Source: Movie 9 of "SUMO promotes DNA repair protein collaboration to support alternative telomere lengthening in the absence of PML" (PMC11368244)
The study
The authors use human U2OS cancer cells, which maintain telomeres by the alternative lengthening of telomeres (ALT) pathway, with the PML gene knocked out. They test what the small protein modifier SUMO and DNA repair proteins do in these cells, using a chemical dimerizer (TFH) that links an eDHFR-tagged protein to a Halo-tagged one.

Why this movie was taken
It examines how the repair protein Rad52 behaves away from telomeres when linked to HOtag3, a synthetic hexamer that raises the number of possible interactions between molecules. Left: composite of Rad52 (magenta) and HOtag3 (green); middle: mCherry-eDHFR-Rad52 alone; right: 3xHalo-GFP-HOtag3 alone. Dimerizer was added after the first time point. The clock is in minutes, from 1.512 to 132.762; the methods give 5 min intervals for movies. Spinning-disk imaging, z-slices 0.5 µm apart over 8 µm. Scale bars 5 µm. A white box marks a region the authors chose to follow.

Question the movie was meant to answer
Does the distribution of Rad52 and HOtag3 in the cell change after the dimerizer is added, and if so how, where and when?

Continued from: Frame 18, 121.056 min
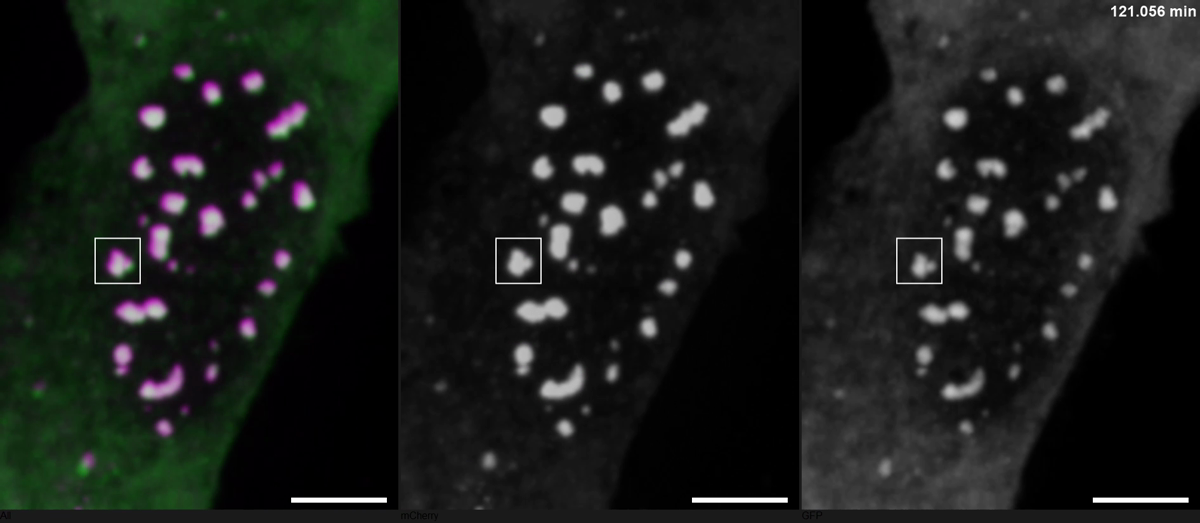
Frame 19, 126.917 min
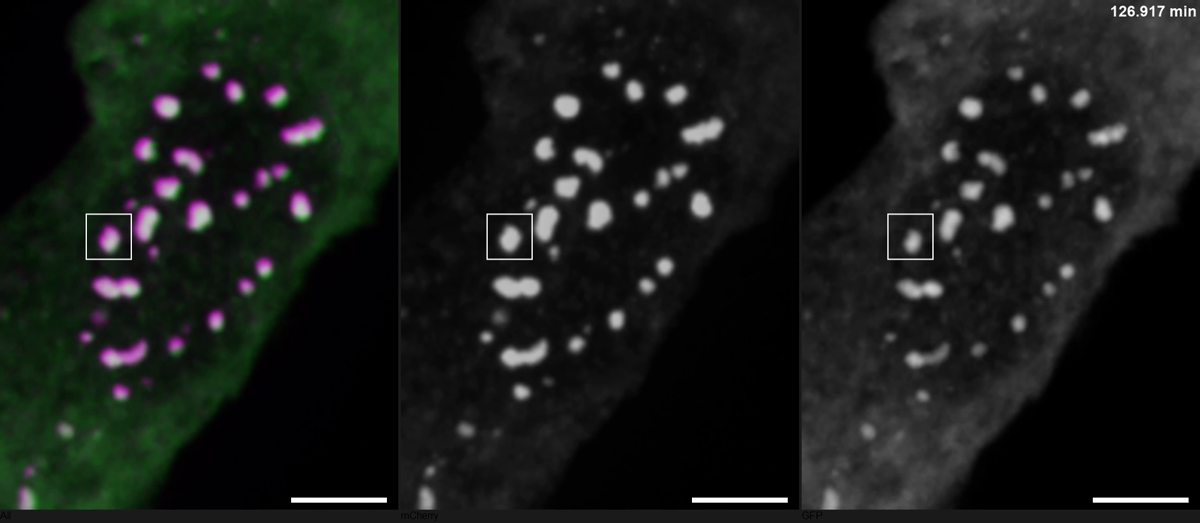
The boxed Rad52-HOtag3 pair probably completes its fusion. The side lobe and notches seen at 121 min are gone, leaving one smooth oval in both channels. If this is fusion, the material relaxed within about 6 min of the first visible contact, and at most 12 min after touching, as expected for a viscous liquid. The oval holds only about three quarters of the HOtag3 signal that the joined pair held at 121 min, so the small partner could instead have moved out of the imaged depth.

The larger flank pair also advances without finishing: its lobes draw closer and its neck thickens, although a shallow waist remains in HOtag3. Size probably contributes to its slower pace. The mid-nuclear arch and its notched neighbour persist, so local stiffness or chromatin still matters.

Below the flank pair, a large condensate fades to a blur in Rad52 while its small, touching neighbour moves away still sharp. It probably left focus rather than dissolved, so that contact had not led to fusion. A focus shift would also explain a slight rise in HOtag3 haze over the nucleus.

The cell margin retracts and the nucleus skews, its upper and lower condensates shifting in opposite directions; the lower hook opens as it does so. Otherwise HOtag3 stays in the same bodies and the cytoplasm.

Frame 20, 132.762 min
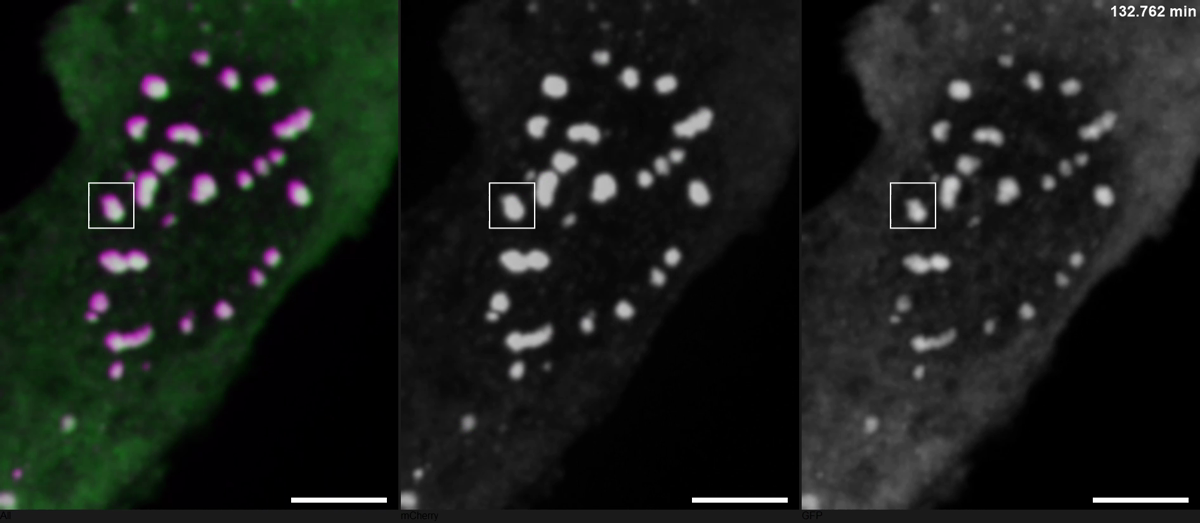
The boxed Rad52-HOtag3 body remains a single oval in both channels, now tilted with a slight corner. Its HOtag3 signal is back to about the sum of the two bodies before they touched, which supports true fusion over a partner hidden or lost from view; the low value at 127 min was probably focus.

The condensate that blurred at 127 min returns sharp, again touching its small neighbour, so it had indeed left focus rather than dissolved.

The nuclear flank around the box shifts further than either pole as the upper cell margin spreads. This uneven deformation probably pushes the nearby rod against the condensate above it, making a new contact that has not fused. The mid-nuclear arch flattens, but its neighbour stays notched. The large flank pair still shows a waist, but its neck stays nearly as thick as at 127 min and clearly thicker than at 121, so it is fusing slowly.

By the end, Rad52 has gone from diffuse to condensed across the nucleus without an engineered telomere anchor, and HOtag3 has joined it there while much stays cytoplasmic. The condensates can fuse, but slowly and unevenly, as viscous material held among chromatin might.

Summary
At 1.5 min, before dimerizer, Rad52 is spread through the nucleoplasm and thinner in nucleoli, while HOtag3 fills the cytoplasm, its nuclear level about 0.4 of that. TFH should link many Rad52 molecules to each hexamer, but the nuclear envelope initially keeps most partners apart. HOtag3 rises in the nucleus from 16 min, to about 0.6 of the cytoplasmic level by 33–45 min, partly through focus haze but probably mainly by entry. It gathers on pre-existing cytoplasmic Rad52 bodies from 33 min, and nuclear Rad52 becomes mottled at 45 min. Fine clusters containing both proteins appear by 51 min and become discrete bodies by 57–62 min, while the surrounding nucleoplasm loses Rad52. Delayed, rapid conversion suggests a concentration threshold, probably reached as linked HOtag3 accumulates in the nucleus.

The condensates then coarsen slowly, from about 40 bodies at 57–68 min to about 25 after 97 min with little change in total area. Some neighbours fuse, including a mid-nuclear pair (97–103 min) and the boxed pair (separate at 115, touching at 121, one body at 127–133 min). Other contacts keep waists for over 30 min. HOtag3 keeps loading into them until about 115–121 min. This suggests viscous, partly constrained material, shifted about as the cell and nucleus deform.

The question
Yes, the distribution changes. Rad52 goes from diffuse to concentrated in condensates throughout the nucleoplasm, outside nucleoli, and HOtag3 joins it there although much stays diffuse in the cytoplasm. Frames at 1.5–45 min show diffuse Rad52 while HOtag3 enters, 45–62 min the transition, and 68–133 min the maturation. The boxed fusion at 115–133 min supports liquid-like behaviour: the final oval holds about the HOtag3 of both partners.

The movie answers where and when clearly for this cell, but cause only partly. It has no cell without dimerizer or HOtag3, so the need for added valency is inferred. It has no telomere marker, so it cannot confirm that condensates are away from telomeres. Nor does it test DNA repair.

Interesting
1. HOtag3 enters a nucleus that first excluded it. Nuclear HOtag3, condensates included, goes from about 0.4 of the cytoplasmic level to 0.7 at 62 min and about 0.9 late, too much for gathering of the starting nuclear pool, though one optical plane was measured. Rad52's nuclear localization domain [PMC12002259] may carry linked hexamers in, making import the cause of the lag. In the companion BLM cell, with little cytoplasmic HOtag3 visible, condensates exist by 17 min, so slow TFH entry is unlikely. Fairly sure of entry, less of the route. Test by blocking import, or by adding a localization signal to HOtag3 and asking whether the lag shortens.

2. Fusion is uneven: the boxed pair rounds within about 6 min of first seen contact, while the larger flank pair keeps a waist from 97 to 133 min, its neck only slowly filling. Size, gel-like crosslinking or chromatin could explain this; in simulations of nucleoli, the chromatin network slows droplet coalescence [PMC8613291]. Confident in the difference, unsure of the cause. Test with FRAP, faster imaging and chromatin labelling or decompaction.

3. Cytoplasmic Rad52 bodies, present before dimerizer, recruit HOtag3 before nuclear condensates form, and to different degrees. They may be aggregates with exposed Rad52, or vesicles taking up both proteins. Confident in the recruitment, unsure of their identity. Test with LysoTracker, autophagy markers and an eDHFR-mCherry control lacking Rad52.

